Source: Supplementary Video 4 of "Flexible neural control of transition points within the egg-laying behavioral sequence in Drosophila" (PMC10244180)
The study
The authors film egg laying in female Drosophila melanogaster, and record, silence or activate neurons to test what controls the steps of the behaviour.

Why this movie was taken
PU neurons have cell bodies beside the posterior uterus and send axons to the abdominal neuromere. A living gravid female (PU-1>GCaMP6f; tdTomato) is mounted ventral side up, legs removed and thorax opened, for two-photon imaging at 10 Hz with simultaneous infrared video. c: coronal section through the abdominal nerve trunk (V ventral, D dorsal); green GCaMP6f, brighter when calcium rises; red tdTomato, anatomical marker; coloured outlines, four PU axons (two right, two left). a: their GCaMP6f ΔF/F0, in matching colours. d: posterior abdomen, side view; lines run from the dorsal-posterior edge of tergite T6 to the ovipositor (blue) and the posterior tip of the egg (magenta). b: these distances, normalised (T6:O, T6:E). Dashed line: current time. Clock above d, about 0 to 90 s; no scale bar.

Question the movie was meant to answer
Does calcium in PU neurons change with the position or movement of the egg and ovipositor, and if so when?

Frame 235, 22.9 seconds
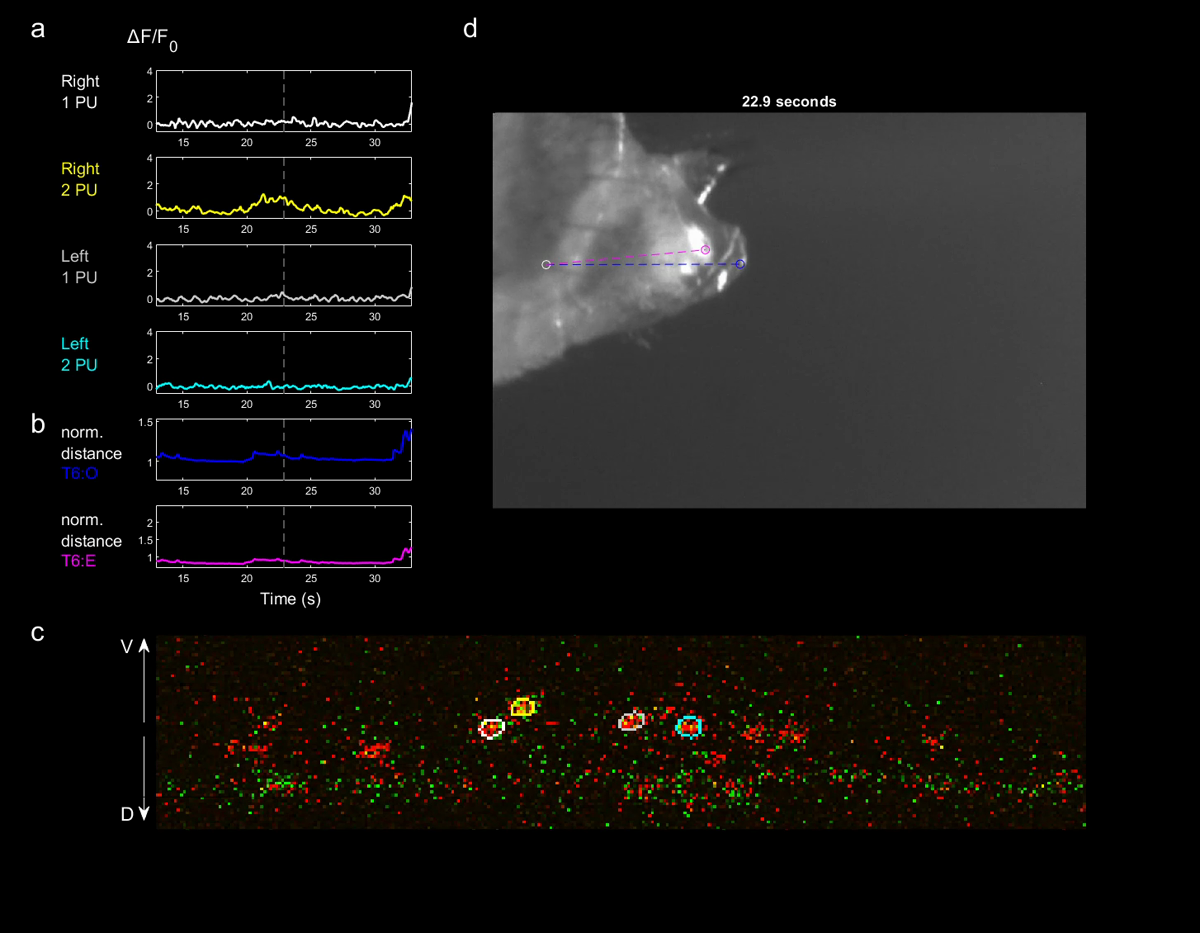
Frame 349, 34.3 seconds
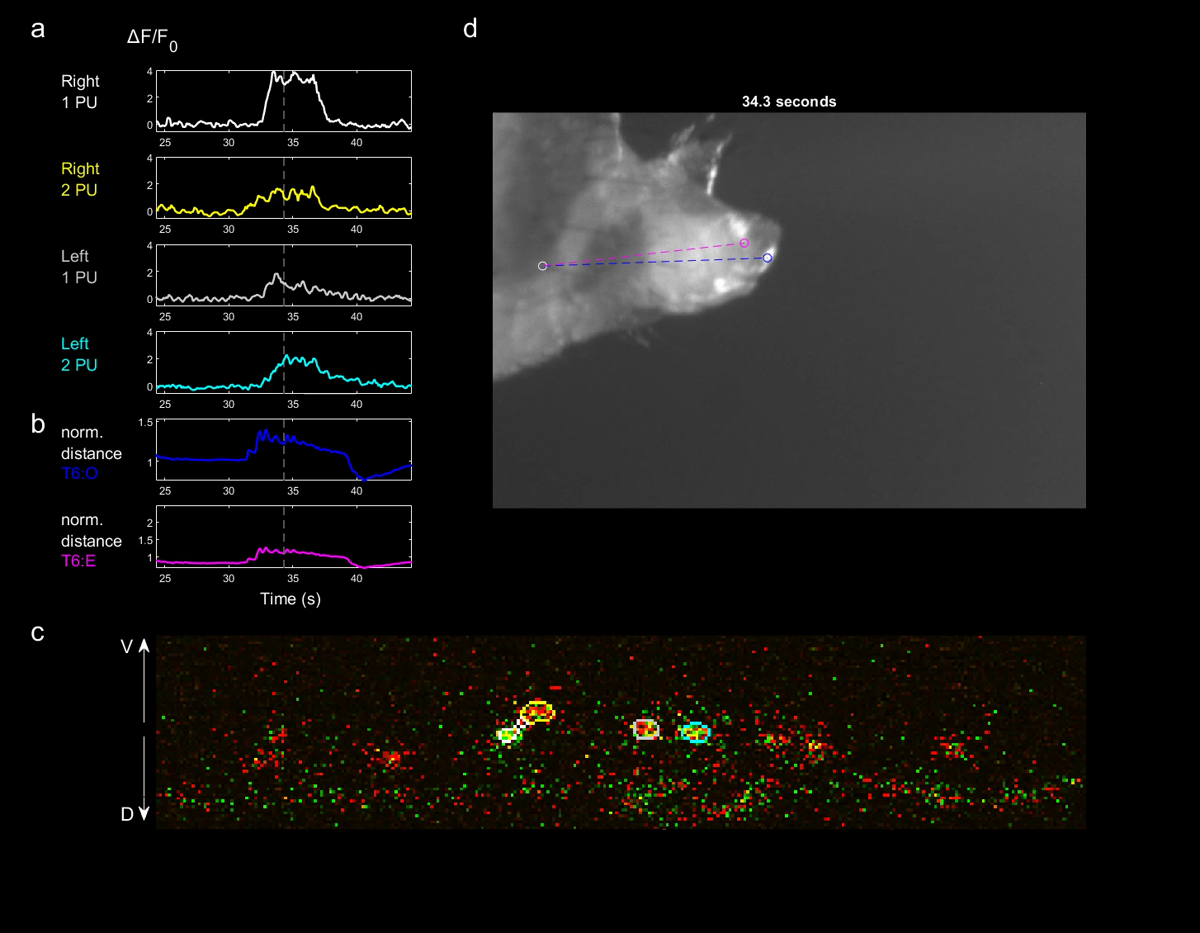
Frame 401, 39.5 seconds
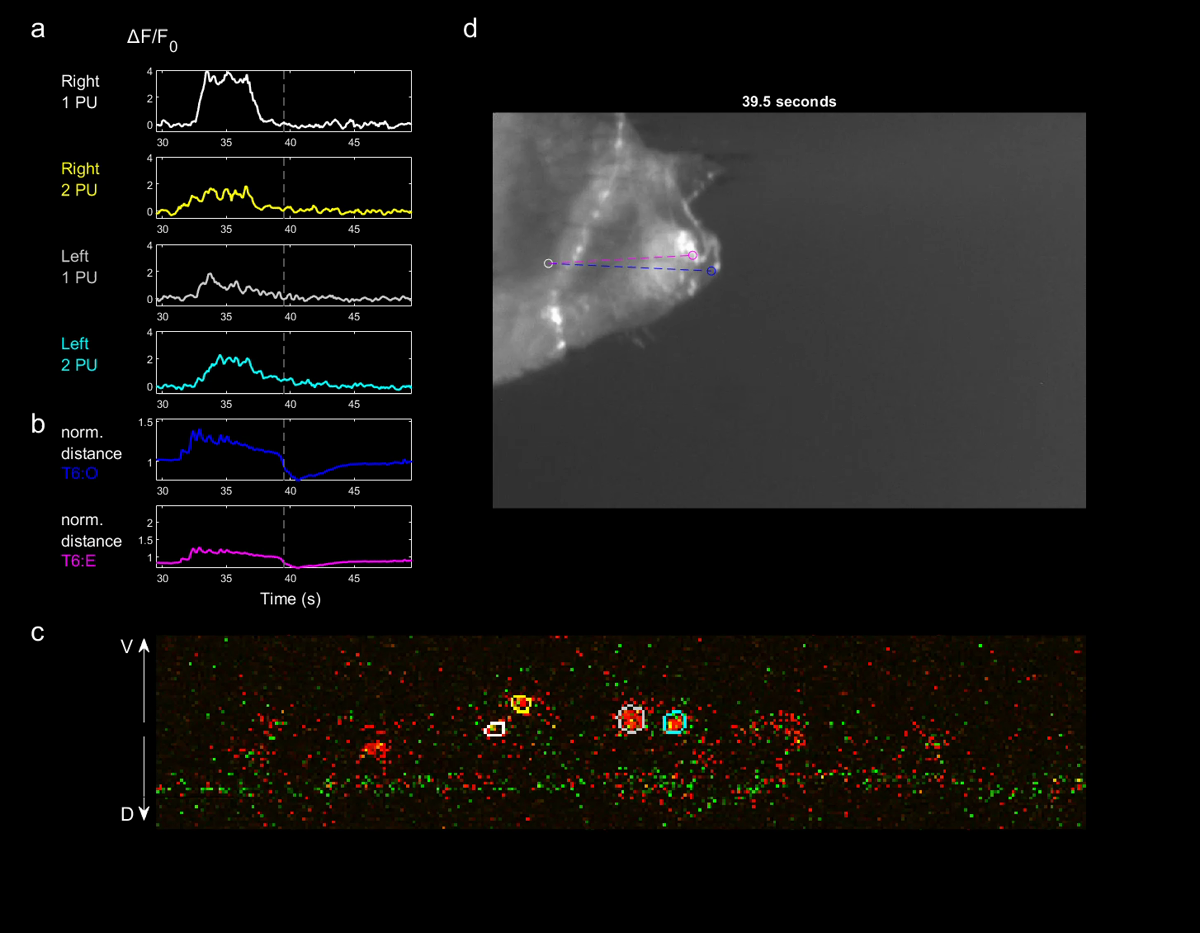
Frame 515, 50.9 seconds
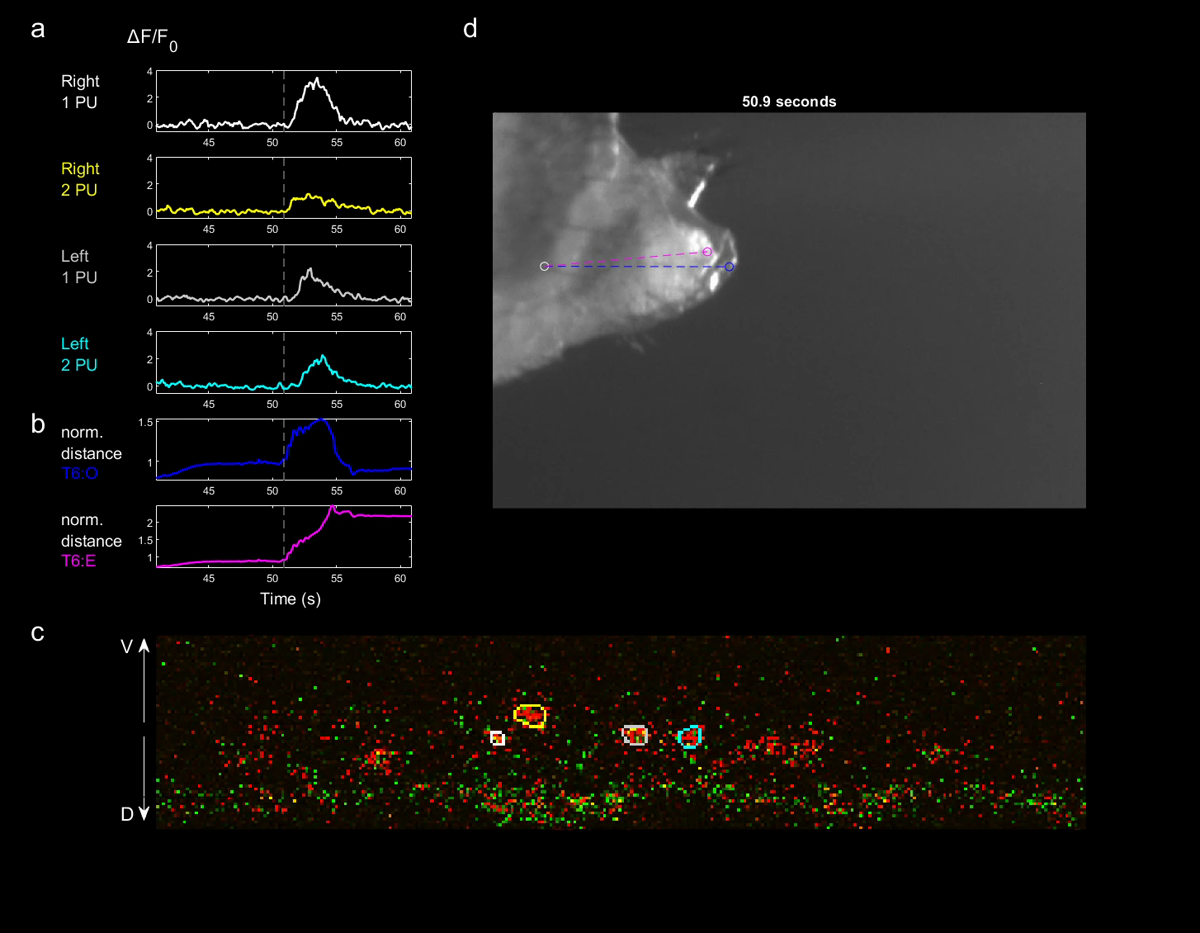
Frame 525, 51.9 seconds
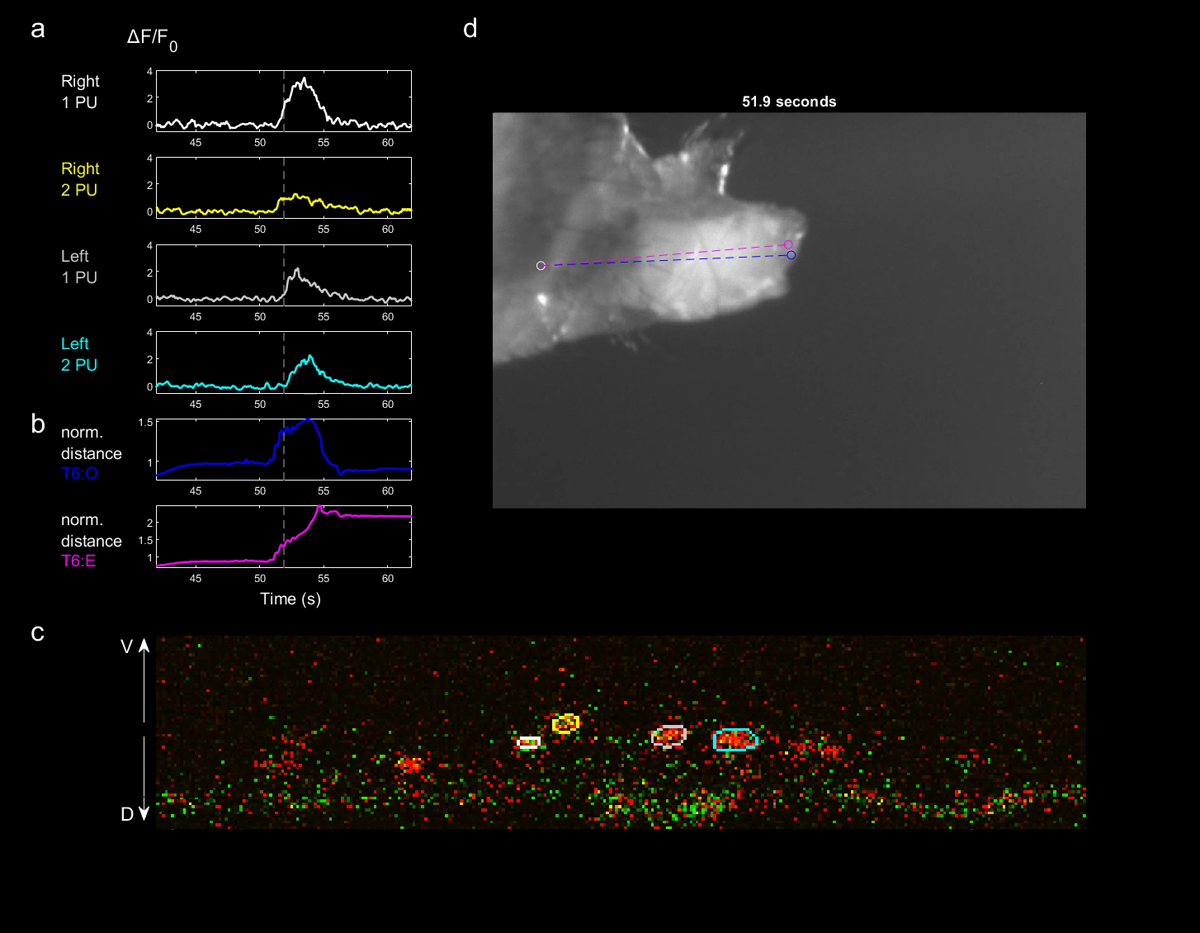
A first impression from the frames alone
PU calcium collapses on both sides while ovipositor and egg are still extended. Seen: from about 36.7 s Right 1 and Right 2 fall almost together and Left 2 drops sharply, while T6:O is still about 1.1-1.2. The fast retraction comes only after about 39 s. Known: calcium indicators lag spiking, so firing probably stopped even earlier. Inference: a shared loss of load, such as uterine muscle relaxing, or a shared inhibitory signal ends PU activity before the push is visibly abandoned. PU silence could therefore help trigger withdrawal, or both could follow one upstream command to give up.

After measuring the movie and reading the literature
Egg-sensing neurons quieten as the egg slips back
In a failed egg-laying push, three of four recorded egg-sensing nerve fibres go quiet about two seconds before the ovipositor snaps back in, but the egg has already begun slipping back by then, so the fibres are most simply read as following the egg; what causes the quieting was not tested.

When a fly fails to push out an egg, the egg slips back and the ovipositor withdraws. PU neurons beside the posterior uterus report that the egg has advanced. The first reader saw PU calcium collapse while egg and ovipositor were still out.

Untested first: no muscle signal, spike recording or manipulation accompanies these pushes, so cause cannot be tested here. A position-threshold model that had not seen the fall failed to predict it.

The observation is real. Three of four axons fall together, steepest at 37.0 s; the fourth, Left 1, had faded since 34 s. Raw green confirms two of the three, with red steady. At half-fall 58 % of the egg's excursion and 42 % of the ovipositor's remain. The fast retraction comes at 39.4 s. The pattern repeats: PU is at half while more than half of the egg's excursion remains in 4 of 6 failed pushes across two recordings.

'Before the push is visibly abandoned' is wrong. Thrusting stops at about 35.7 s, the tip begins its faster backward slide at about 36 s, and PU falls after that. The retreat has stages, and PU drops out in the first. Video 5 shows this too: bright egg area shrinks in a first step, with PU, before a second.

Does PU follow the egg? Averaged over axons, it falls after the egg starts back in 6 of 6 pushes. Per axon it is 18 of 24 after and 5 before, and in one push three of four axons fall first, which suggests adaptation. PU also falls further than the egg has moved (18 of 24 at the half level), so it is not a plain read-out of position. A threshold can produce that for Right 1 and Left 2 when fitted to the fall, but not for Right 2. Load rather than position remains possible.

Does PU silence trigger withdrawal? After expulsion, switching off PU stimulation stops burrowing within a fraction of a second, so it could. But all axons reach half before the fast egg retreat in only 3 of 6 pushes, thrusting here had already stopped, and the paper's model has abortion occur while PU is active. The idea is weak, not excluded.

The paper plots this event in Fig. 5g and says PU returned to baseline as the egg retreated; Fig. 5h,j,k show the same shape. Only the exact order within the retreat is left unstated.

Verdict: a true, repeated and already plotted observation, most simply explained by unloading as the egg slips back, with adaptation contributing. Causation is untested.

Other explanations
1. End of active pushing lowers the load (muscle relaxes). The first reader's main idea, and compatible with the best explanation. It also suits PU falling further than the egg. The last thrust (about 35.7 s) precedes the fall. Untested: no muscle recording. About 50 % as a contributor.
2. Sensory adaptation. Left 1 fades from 34.0 s with the egg held out, and Video 5 axons begin falling before the egg in the push at 20 s. It does not by itself explain three axons falling together at 36.7 s. About 40 % as a contributor.
3. PU silence triggers withdrawal. For: after expulsion, burrowing stops about 0.2 s (median read from the plot; 93 events) after PU photostimulation ends, so a PU drop can end burrowing (Extended Data Fig. 8a); silencing PU shortens burrowing. Against: the lead occurs in only 3 of 6 pushes, thrusting had already stopped, withdrawal here lags 2.3 s, and the paper's model has burrowing abort while PU is still active (Fig. 7d). About 10 %.
4. Shared central inhibition of PU axons. Fits synchrony of three axons on both sides; shared load fits it too. Untested. About 7 %.
5. ROI or imaging artefact. Rejected for Right 1 and Left 2 (red steady); tdTomato is flat for all four axons in Fig. 5g. Under 2 %.

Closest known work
- PMC10244180 (opened; the source) is the nearest. Same: this event, these traces, PU returning to baseline as the egg retreats, and PU inactivation as a behavioural signal. Left as new: only the order within the retreat (PU at half while more than half of the egg's excursion remains, 4 of 6 pushes) and Right 2's hysteresis, neither stated in the text read.
- PMC10713638 (passages opened): abdominal-ganglion neurons for egg deposition, by activation and silencing. No PU-type imaging in the passages read.
- PMC13009157 (search result only): leg hair plates as limit detectors; similar range-limited sensing, different organ.
- PMC10356611 (search result only): oviDN calcium before the egg-laying decision; central, not about retreat.

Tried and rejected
- My first version said the egg moves back before PU falls in all six pushes. That holds only for the four-axon mean; per axon it is 18 of 24 at the 80 % level.
- The held-out threshold model missed the fall, and its threshold is not identifiable.
- T6:E and T6:O fit equally well, so egg and ovipositor position cannot be separated here.
- Right 2 fits failed with both distances (39.5 and 39.1 s predicted, 37.1 s observed).
- Video 5: Right 1 and T6:E are clipped by the plot limits, so timings near those peaks are approximate. One automatic pick of steepest egg retreat (9.1 s) marks the first step, not the last (10.8 s), so 'lead over withdrawal' is 3 of 6 or 4 of 6 depending on the pick.
- The pixel check returned no frames for the Video 5 push at 30 s.
- Searches found no other recording of PU-like neurons in failed pushes.

